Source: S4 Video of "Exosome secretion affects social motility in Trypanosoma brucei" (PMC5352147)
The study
The authors examine exosomes (small secreted vesicles) from procyclic (insect-stage) trypanosomes in which trans-splicing is disturbed, for example by silencing SmD1, and test what these vesicles do to social motility, the collective migration of parasites on semi-solid agarose, where colonies grow radial projections.

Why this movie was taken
Wild-type procyclic cells were plated on semi-solid agarose and left about 3 days until projections had developed. Exosomes (10 µg) purified from SmD1-silenced cells were placed at the edge of one projection and the cells there were filmed. A companion movie shows fetal calf serum, as a protein control, placed at another projection. Single panel, grey-scale microscopy, no fluorescent marker. The place where the exosomes were put is not marked in the frames. The printed clock runs from 00:00 to 06:48 hrs, about 12 min per frame (worked out from 35 frames). Scale bar 50 µm.

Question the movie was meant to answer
How do the cells at the edge of a projection move after exosomes are placed there, and does the position of the edge change over time?

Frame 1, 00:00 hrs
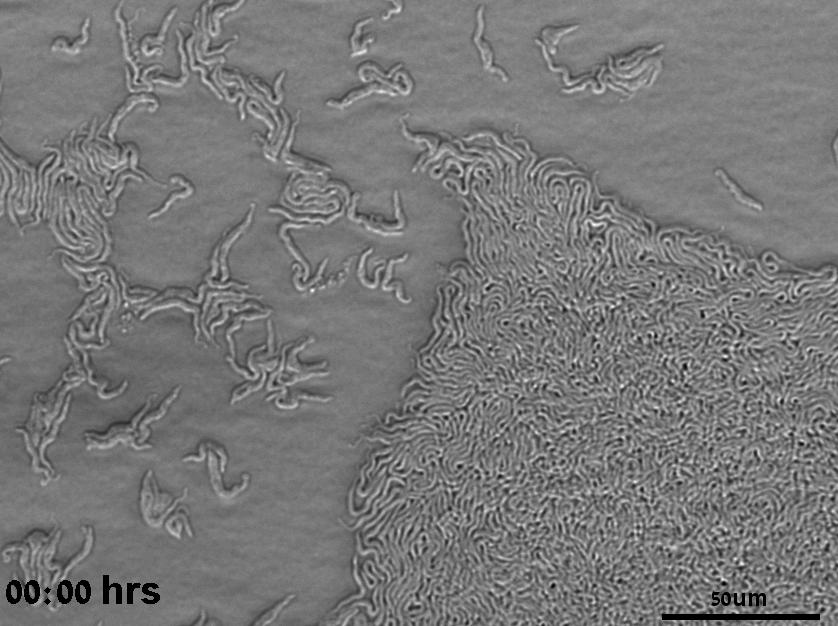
Procyclic *Trypanosoma brucei*, the form that lives in the tsetse midgut, swims with a single flagellum attached along its slender body, its beat normally running from tip to base so that the flagellar end leads. On semi-solid agarose, probably confined to a thin liquid film, the cells migrate as groups. Other work shows that projections avoid one another and links this steering to flagellar cAMP signalling and to pH gradients the parasites make themselves. The experiment asks whether exosomes from SmD1-silenced cells, whose trans-splicing is disturbed, can act as a signal between parasites that alters the advance of a healthy projection.

At the start, the projection is a crowded community with a sharp border. Inside, cells pack so tightly that their bodies form a swirling mosaic; at the rim, many lie side by side or bend back into loops, as if the border holds them in. At its narrow corner, a few cells reach out beyond the mass. Outside, parasites sit singly, in small bundles and in branching chains, separated from the projection by bare agarose. These may be scouts or stragglers; one frame cannot reveal their origin. It also cannot show motion or any exosome response, so this border serves as the baseline.

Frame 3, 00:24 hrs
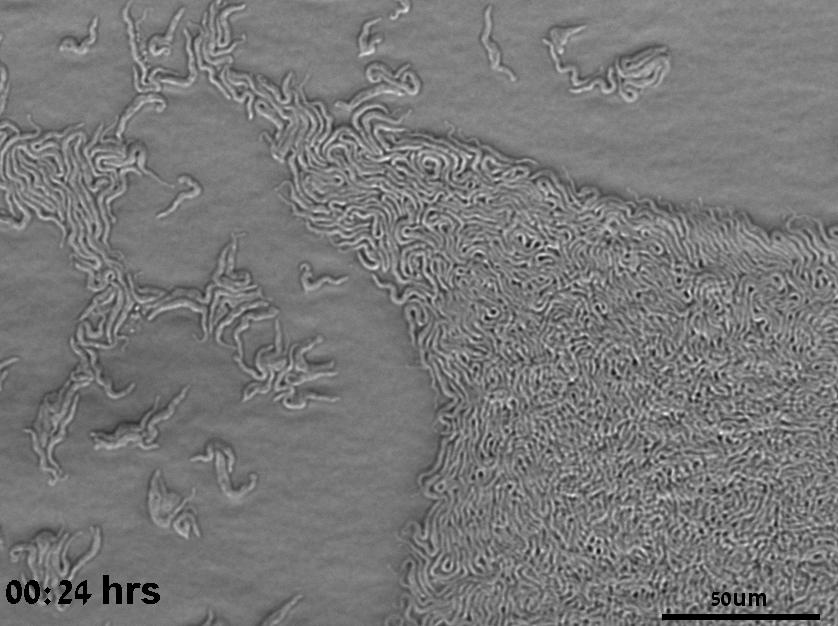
The projection is changing shape as a community: its narrow corner spreads outward while the flank below it withdraws. By 00:12 cells stream from the corner in parallel files and join the nearest outlying cluster. By 00:24 they have absorbed most of it into a broad, crowded arm about 40 µm beyond the old tip, continuous with the branching chain. The flank meanwhile pulls back roughly 15 µm and stays densely packed, so the cells probably shift together rather than scatter. Part of the opposite border moves outward.

Flagellar beating probably drives this flow, and merging liquid films may help the arm fuse with the cluster. Parasites farther out mostly keep their places and postures, which makes "scouts" less likely and suggests they are stuck, perhaps where the film is thin. The flank's retreat could be an early repulsion by exosomes or ordinary redistribution toward the tip; with the application site unmarked, these frames cannot separate the two.

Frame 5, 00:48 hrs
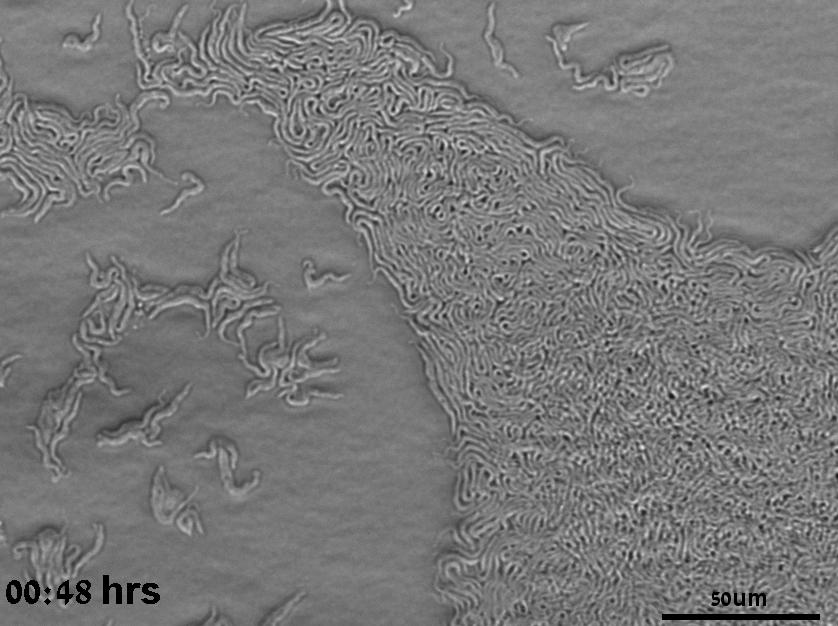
The projection keeps pouring parasites into its new arm, which thickens from a narrow stream to a broad band about as crowded as the parent mass and takes in single cells along its outer side. The border is not simply advancing: the outer edge of the arm moves out roughly 10–15 µm, while the lower flank and the outer border behind the arm draw back about 5–10 µm. The projection therefore seems to be redirecting cells more than spreading evenly.

At 00:36 the inner flank bulges onto a lone parasite, then withdraws by 00:48, leaving that cell essentially in place. This strengthens the idea that isolated cells are stuck, probably by a thin film. The large neighbouring group, by contrast, pulls in its tail and breaks from the branching chain, so crowded groups remain mobile. Cells now line up along the arm's rims, as expected of swimmers confined by a liquid edge. Repulsion by exosomes could favour this redirection, but ordinary collective flow could too.

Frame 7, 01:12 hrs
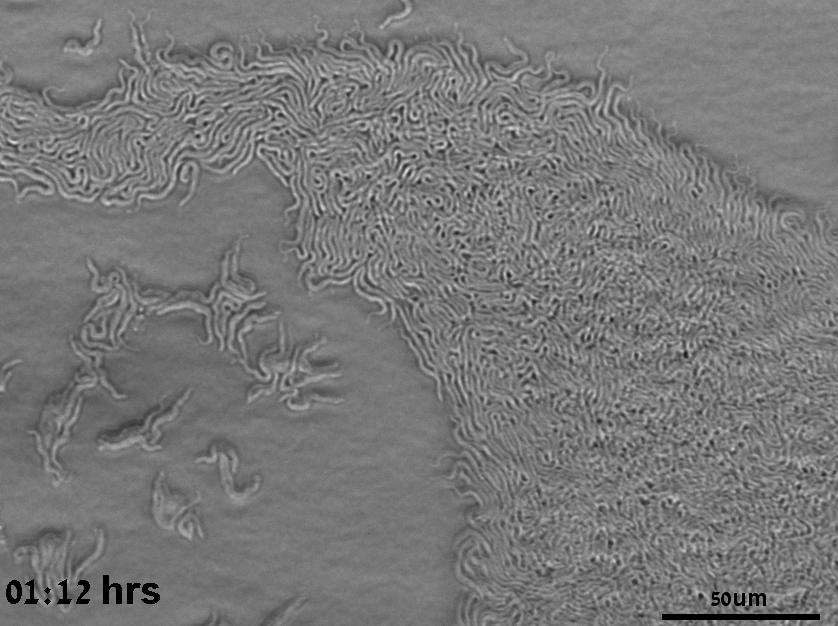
The projection now advances in a surge along its outer flank. By 01:00 cells push out a blunt lobe that reaches the nearby cluster; by 01:12 the lobe's corner has pulled back, but cells have filled the bay beside it, leaving the border about 25–30 µm beyond its earlier position. Many parasites there now lie across the rim rather than along it, with thin tips, probably flagellar ends, reaching outward. In tracked colonies cells halt at the liquid edge in just this posture before turning back, and their swimming shows no bias in the direction of advance (PMC7987620), so this pose need not mean that they drive the edge forward.

Elsewhere, the arm's outer edge withdraws about 10 µm as the arm thickens inward and fuses with the large neighbouring group. The upper inner flank bulges out 15–20 µm; the lower flank hardly moves. Both the outer cluster and the lone parasite the flank had left behind have been taken up, so "stuck" was too strong: such cells probably need liquid or crowding to move. Advance and withdrawal still coexist, so uniform repulsion fits poorly, though local exosome repulsion remains possible.

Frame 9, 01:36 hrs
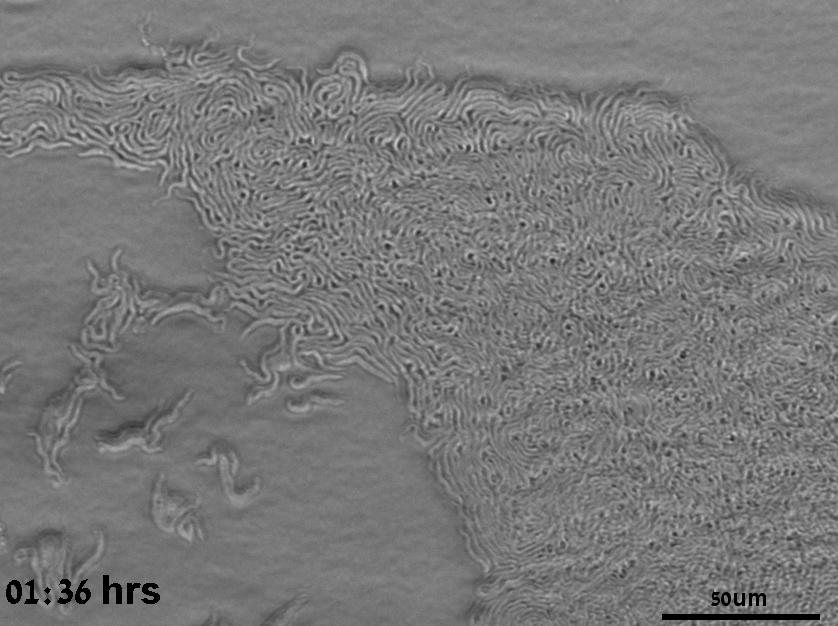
The projection shifts its advance from the outer border to the inner flank. The flank first flattens and pulls back slightly until 01:24; then, within 12 min, a broad front of cells pushes out about 35–40 µm and takes in much of the nearer half of the branching chain. Where they meet, cells lie in parallel files pointing toward the chain, suggesting streaming into it, perhaps helped by merging liquid films. The chain's far half and more distant cells barely move, supporting the idea that outliers wait for liquid or crowding. Procyclic cells swim several µm per second, so the film edge or group turning, rather than swimming speed, probably limits the front.

The outer border above this surge retreats about 10–12 µm, partly undoing its recent advance, while its far shoulder bulges outward. The arm narrows as its inner rim withdraws. Retreat beside advance could reflect local exosome repulsion, but cells drawn into the new front explain it equally well.

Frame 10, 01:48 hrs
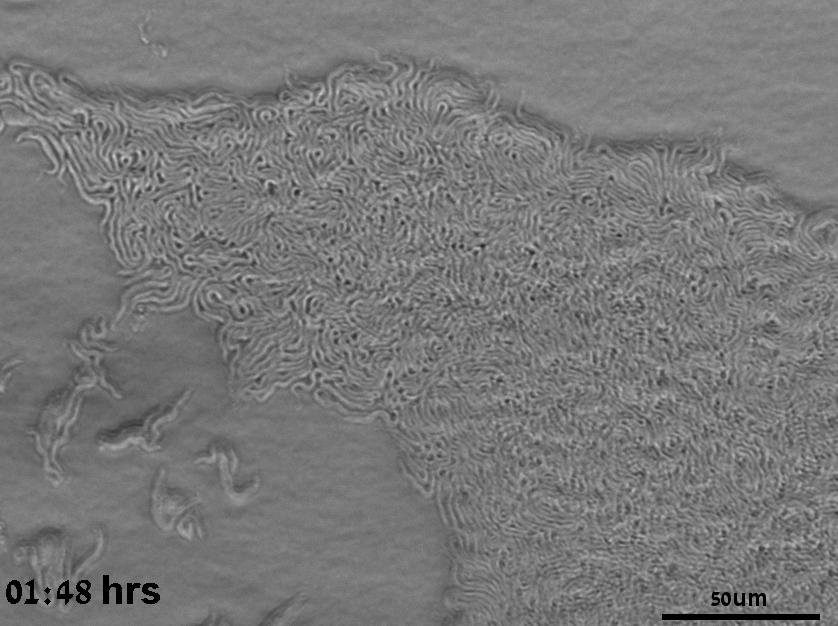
The projection is shifting as a body toward its inner side. Over 12 min, the upper inner flank advances another 30–35 µm, filling the corner beneath the arm and taking in the chain's next cluster. The strays just below are absorbed too, and the lower flank moves out 7–10 µm. Files of parasites still point toward the chain's remaining end, which, like the distant outliers, stays put. This again suggests that outliers are collected when the community's liquid edge reaches them.

The outer border meanwhile withdraws 10–18 µm in two stretches, on either side of a lobe that holds its ground. Near the arm, retreating cells lie along the rim, whereas many in the lobe point across it; whether that posture helps to hold an edge cannot be told from one pair of frames. One thin cell or fragment is left outside.

The ground gained and lost is nearly equal, roughly 2,200 and 2,000 µm², so cells are probably being redistributed, not lost. Repulsion from the outer side would now fit better than before, but with the exosome site unmarked, cells drawn toward the inner front remain equally plausible.

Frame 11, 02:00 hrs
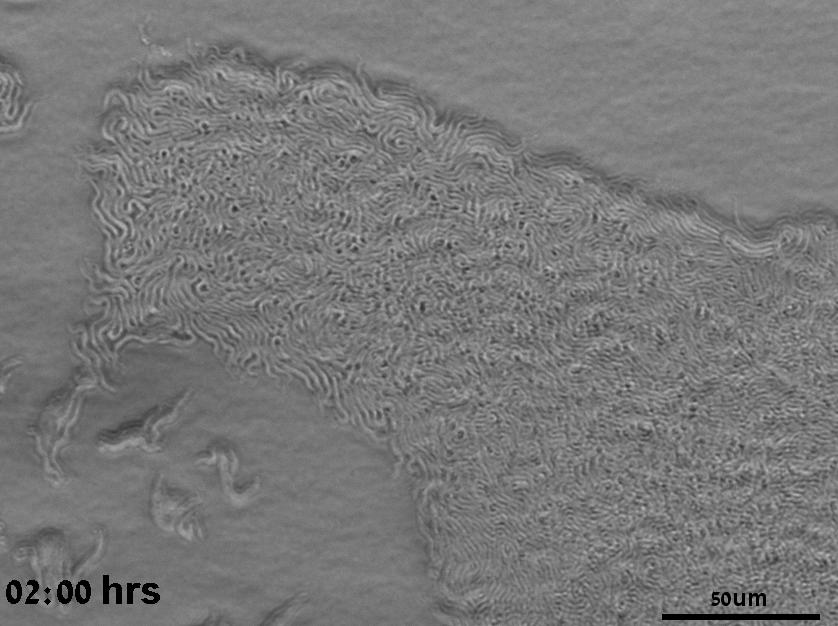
The projection is drawing its cells out of the outer border and gathering them into a broad, blunt head. Over 12 min, the body's outer border falls back about 5–24 µm and straightens into a long slope. The deepest withdrawal is at the shoulder nearer the base; the lobe that had just held its ground splits in behaviour, its far part holding or swelling slightly while its near part falls back up to about 15 µm and joins the slope, with cells now lying along the rim. A thin cell or fragment is again left standing at the rim.

Meanwhile the arm breaks: its far end stays behind as an isolated group beyond about 20 µm of bare agarose. The head's outer edge swells about 11–16 µm, and its lower corner thickens its link with the chain. Part of the inner flank retreats slightly, while farther back it advances 5–10 µm. Outliers stay put.

The visible ground lost is about twice that gained, so besides draining toward the head some cells probably packed closer or left the field. Sustained withdrawal fits repulsion on the body's outer side, but the swelling beside it argues against a uniform effect.

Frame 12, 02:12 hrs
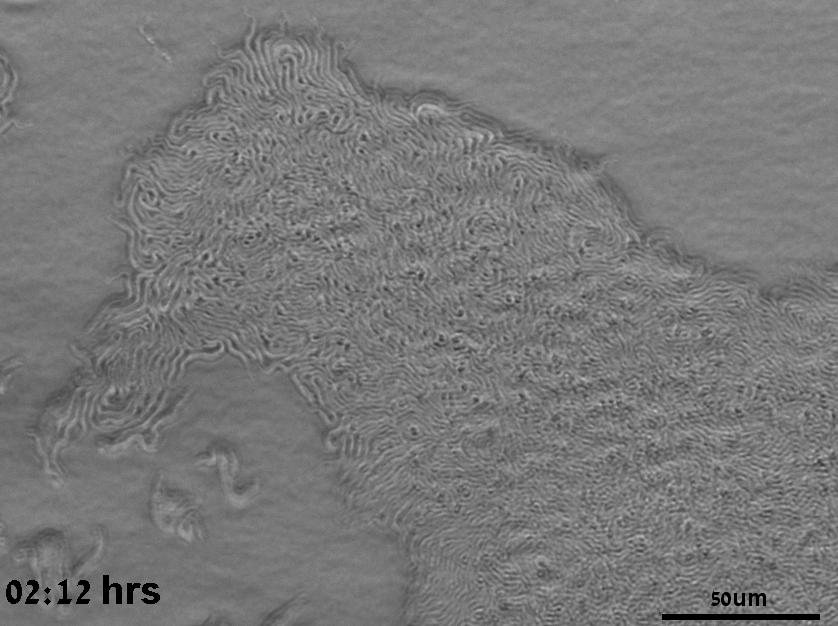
The projection resumes its sideways shift toward its inner side and pours cells into the chain again. Over 12 min the outer border near its base falls back about 13-20 µm, while the opposite inner flank advances roughly 7-19 µm, so the packed community has mostly moved across rather than shrunk. The thin cell left at the basal rim is no longer visible; the one beyond the head stays put.

The blunt head is reshaped too. Its far corner drains by about 20 µm and its outer end draws back about 8-10 µm, while a narrow lobe pushes out about 10 µm on the outer side. The thin link at its lower corner becomes a band about 25-30 µm wide, with parallel files of cells, absorbing another chain cluster. The chain's tip and the unjoined outliers barely move, again suggesting that they need the community's liquid.

Paired retreat and advance strengthens the case for repulsion near the outer base, but the new outer lobe shows any effect is local, and collective flow remains possible.

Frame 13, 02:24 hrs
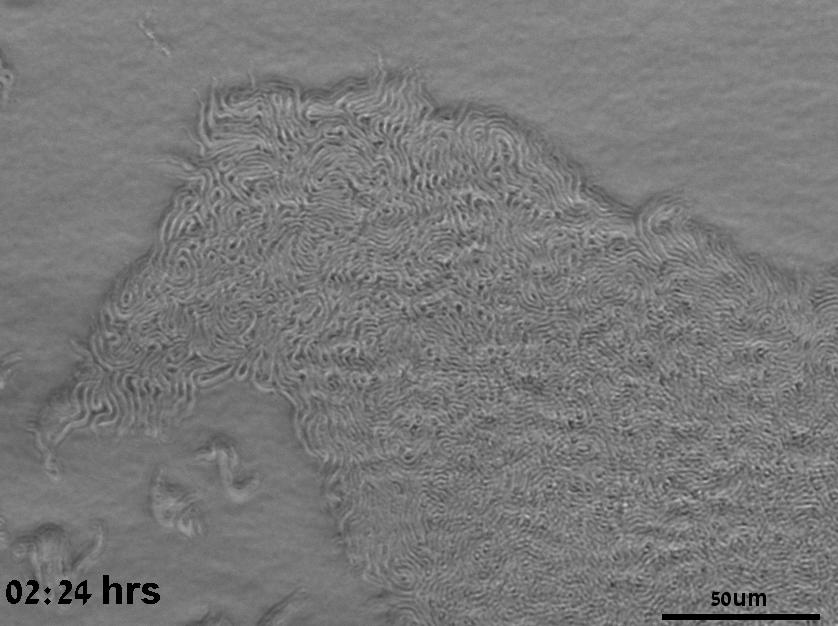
The projection is pulling in its blunt head while its body broadens. Over 12 min the head's outer end falls back about 15 µm, erasing the lobe that had just pushed out, and its far upper corner withdraws about 20 µm. Thin strands, probably cells or flagella caught at the receding edge, point outward there. Meanwhile the outer border near the base regains roughly 10–15 µm, and the inner flank advances about 7–18 µm. The ground gained and lost is almost equal, about 1,800 µm² each, so cells probably flow back from the head into the body.

The head's lower corner keeps feeding the chain. Cells fill the notch beside the last absorbed cluster and take in the bundle that had lain still beside the chain since the start, forming a broader band fringed by parallel files. The chain's tip and the other nearby outliers still hold their places.

The basal re-advance weakens my earlier case for lasting repulsion there. Retreat is now focused on the head's end, where exosome repulsion is possible, but its lobes come and go so quickly that ordinary flow remains sufficient.

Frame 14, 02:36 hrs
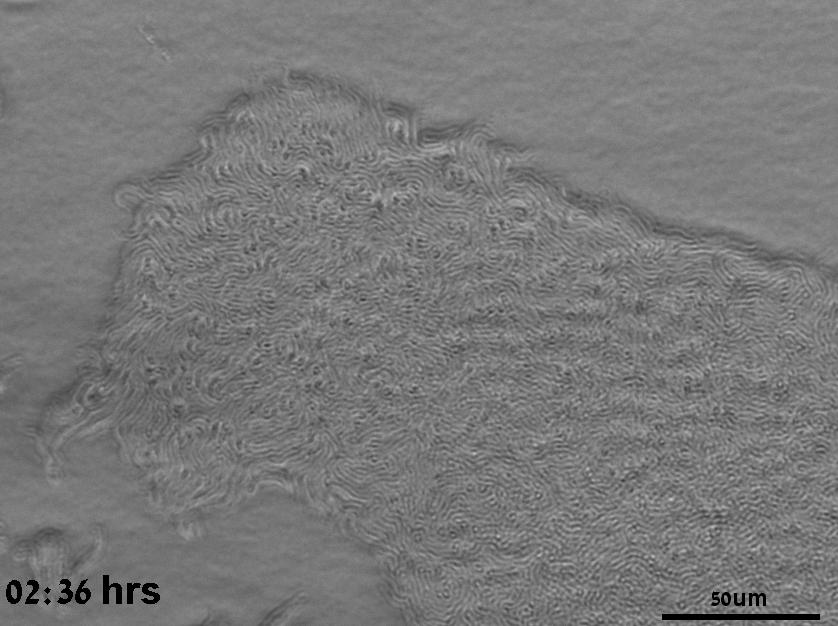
The projection turns its surge onto the inner side again, draining its outer rim as it does so. Over 12 min, parasites fill the bay between the chain and the inner flank, carrying the border about 35 µm across bare agarose. They engulf two outlying groups that had stayed put for many frames, although the lower end of one still projects from the new rim. This supports the view that outliers wait for the community's liquid edge. At the chain's tip, cells begin to stream into the bundle; the next group beyond remains in place. The head's far side bulges about 10–15 µm, while the inner flank farther back retreats about 10 µm.

On the outer side, the shoulder behind the head falls back about 10–13 µm and a small lobe near the base disappears, leaving a long slope with most cells lying along it. A tuft still points outward at the shoulder. The crowd's finer, fainter texture probably reflects a slow change of focus rather than tighter packing, because cells lying alone have blurred too.

Renewed outer withdrawal partly restores the case for repulsion there, but a community drawn toward its inner front would look the same.

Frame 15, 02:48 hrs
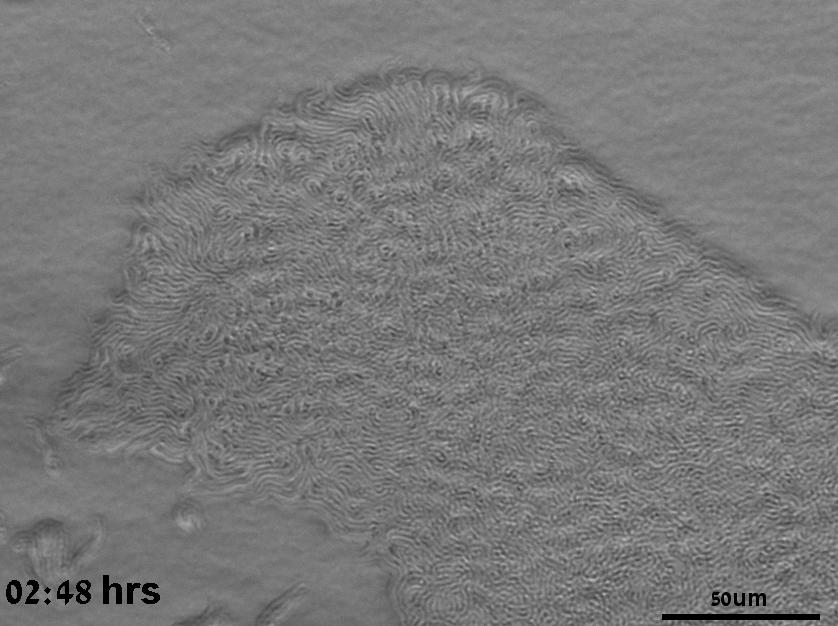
The projection reverses its outer shoulder, turning the stretch that had just fallen back into a broad, rounded front. Over 12 min parasites push about 15–20 µm onto bare agarose there, just where a tuft had pointed outward. Many now stand in parallel files across the rim or loop back at it, as if the crowd presses against the liquid edge. Beside this bulge the border retreats: by about 9–12 µm on the head's outer end and 12–17 µm toward the base, where cells lie along a straight slope. Cells from both sides probably feed the bulge.

On the inner side, parasites fill the looped link and take in most of the bundle at the chain's tip, leaving one thin cell beyond the rim. The lobe behind it withdraws about 15 µm, leaving a small rounded clump just where the lower end of an engulfed group had been. So the advancing crowd collects most outliers, but not every cell it touches leaves with it.

The shoulder's recovery weakens my last case for repulsion there. Persistent repulsion now fits better at the base, though redistribution still suffices.

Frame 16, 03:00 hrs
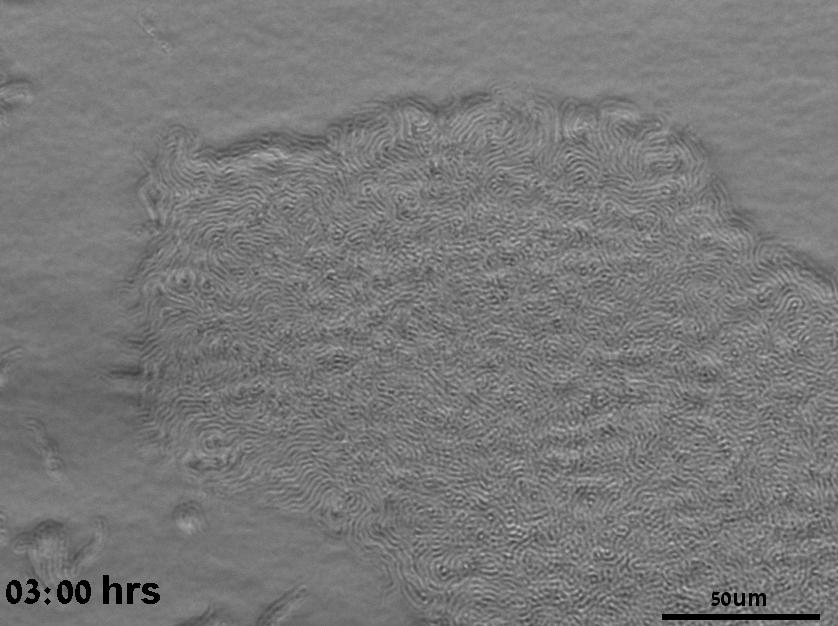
The projection reverses direction, drawing its head back from the chain and sending its front out along the outer border toward the base. In 12 min, parasites convert the straight basal slope into a broad shoulder, advancing about 20–25 µm at the shoulder and 15–20 µm nearer the base. Cells along this new front form fans and tight loops, as if the crowd is turning against the liquid edge. The outer border behind the head falls back about 9–16 µm, though a small lobe persists at the head's far corner.

The corner that linked to the chain retreats about 25 µm. It leaves mostly bare agarose, so the outliers absorbed there, including most of the tip bundle, have probably moved away with the crowd; only one thin cell at the chain's old tip and the rounded clump stay put. This strengthens the idea that most outliers regain mobility within the community's liquid. A few strands still point outward at the receding rim.

The basal surge overturns my last suggestion of persistent repulsion there. Exosomes could be repelling the head, but gains and losses of ground nearly match, so redistribution through a connected crowd remains sufficient.

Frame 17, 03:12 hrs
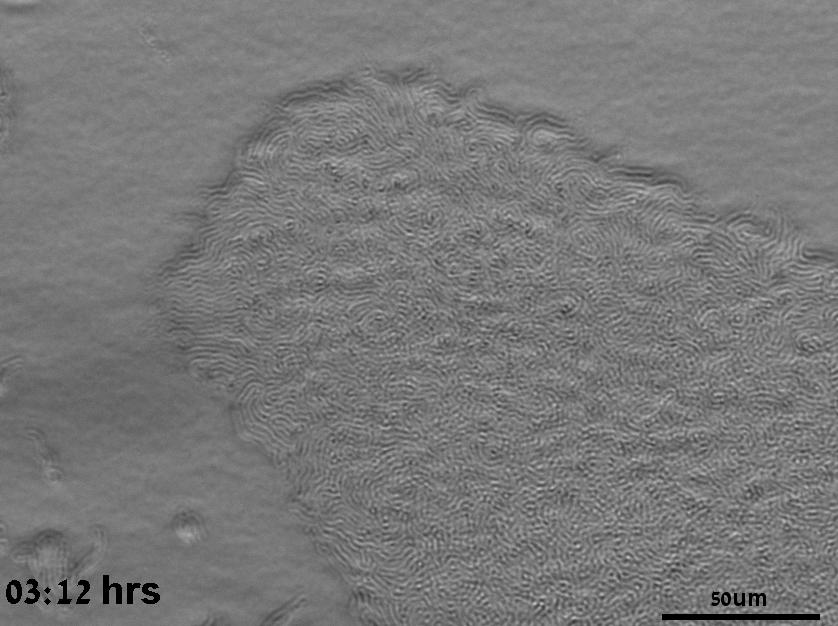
The projection is withdrawing its head, rounding what was a broad, blunt end into a tapered dome. Over 12 min the far corner, with its small lobe, falls back about 25–30 µm and the corner nearest the chain up to about 35 µm more, while the middle of the end retreats only about 10–15 µm. The cells leave almost nothing behind, so they have probably withdrawn as a connected crowd. Along the receding end many lie in parallel files across the rim; they may be swimming inward or being drawn in by the film, which still frames cannot distinguish.

Part of the crowd reappears nearby: the outer border behind the head advances up to about 18 µm, and the inner flank farther back about 15–20 µm. The recent outer shoulder loses about 18 µm. These gains cover only about a third of the ground given up, the first large imbalance of this kind, so many cells must have packed more closely, piled up or moved back out of view. The clump and chain remnant stay put.

Two successive retreats from the chain side make repulsion at the head more plausible, and simple sideways redistribution no longer accounts for all of it, although drainage toward the colony would.

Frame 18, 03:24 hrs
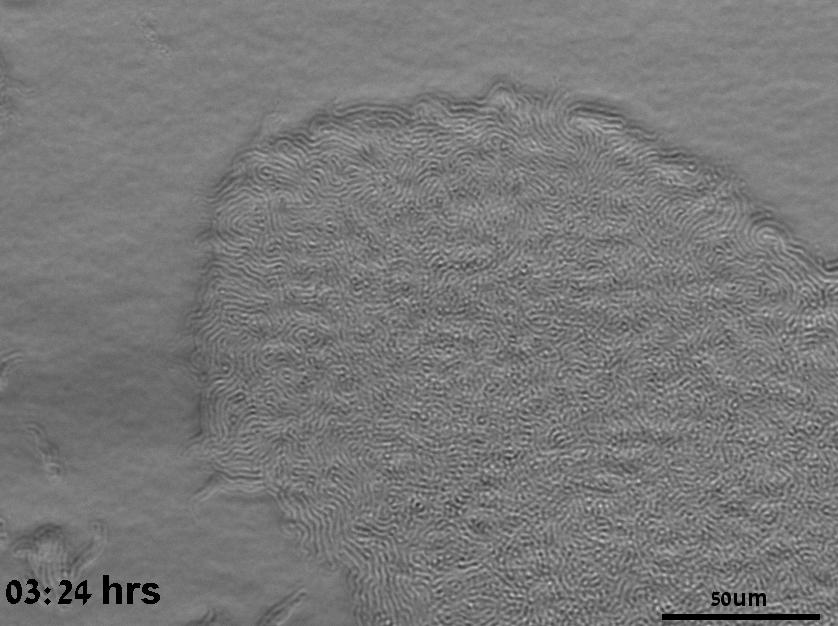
The projection blunts its head again, drawing cells back from the end while they spread along both sides. Over 12 min the head's far end falls back about 10 µm, and the corner facing the chain retreats up to about 12 µm. The outer border behind the head advances about 6-13 µm, and the inner flank pushes out a squared lobe by as much as 25 µm. Parasites at the advancing outer border fan across the rim, whereas many along the receding end lie parallel to it. Withdrawal and spreading are probably linked by flow within the crowded film.

The rounded clump, fixed until now, has disappeared, and a thin spur of cells on the new lobe points toward its former site. The lobe probably reached it between frames and took it up, though it could have left independently. The chain remnants stay put.

A third successive loss at the head's far end strengthens the case for repulsion there, but the inner flank readvances toward the chain side, so any effect remains local.

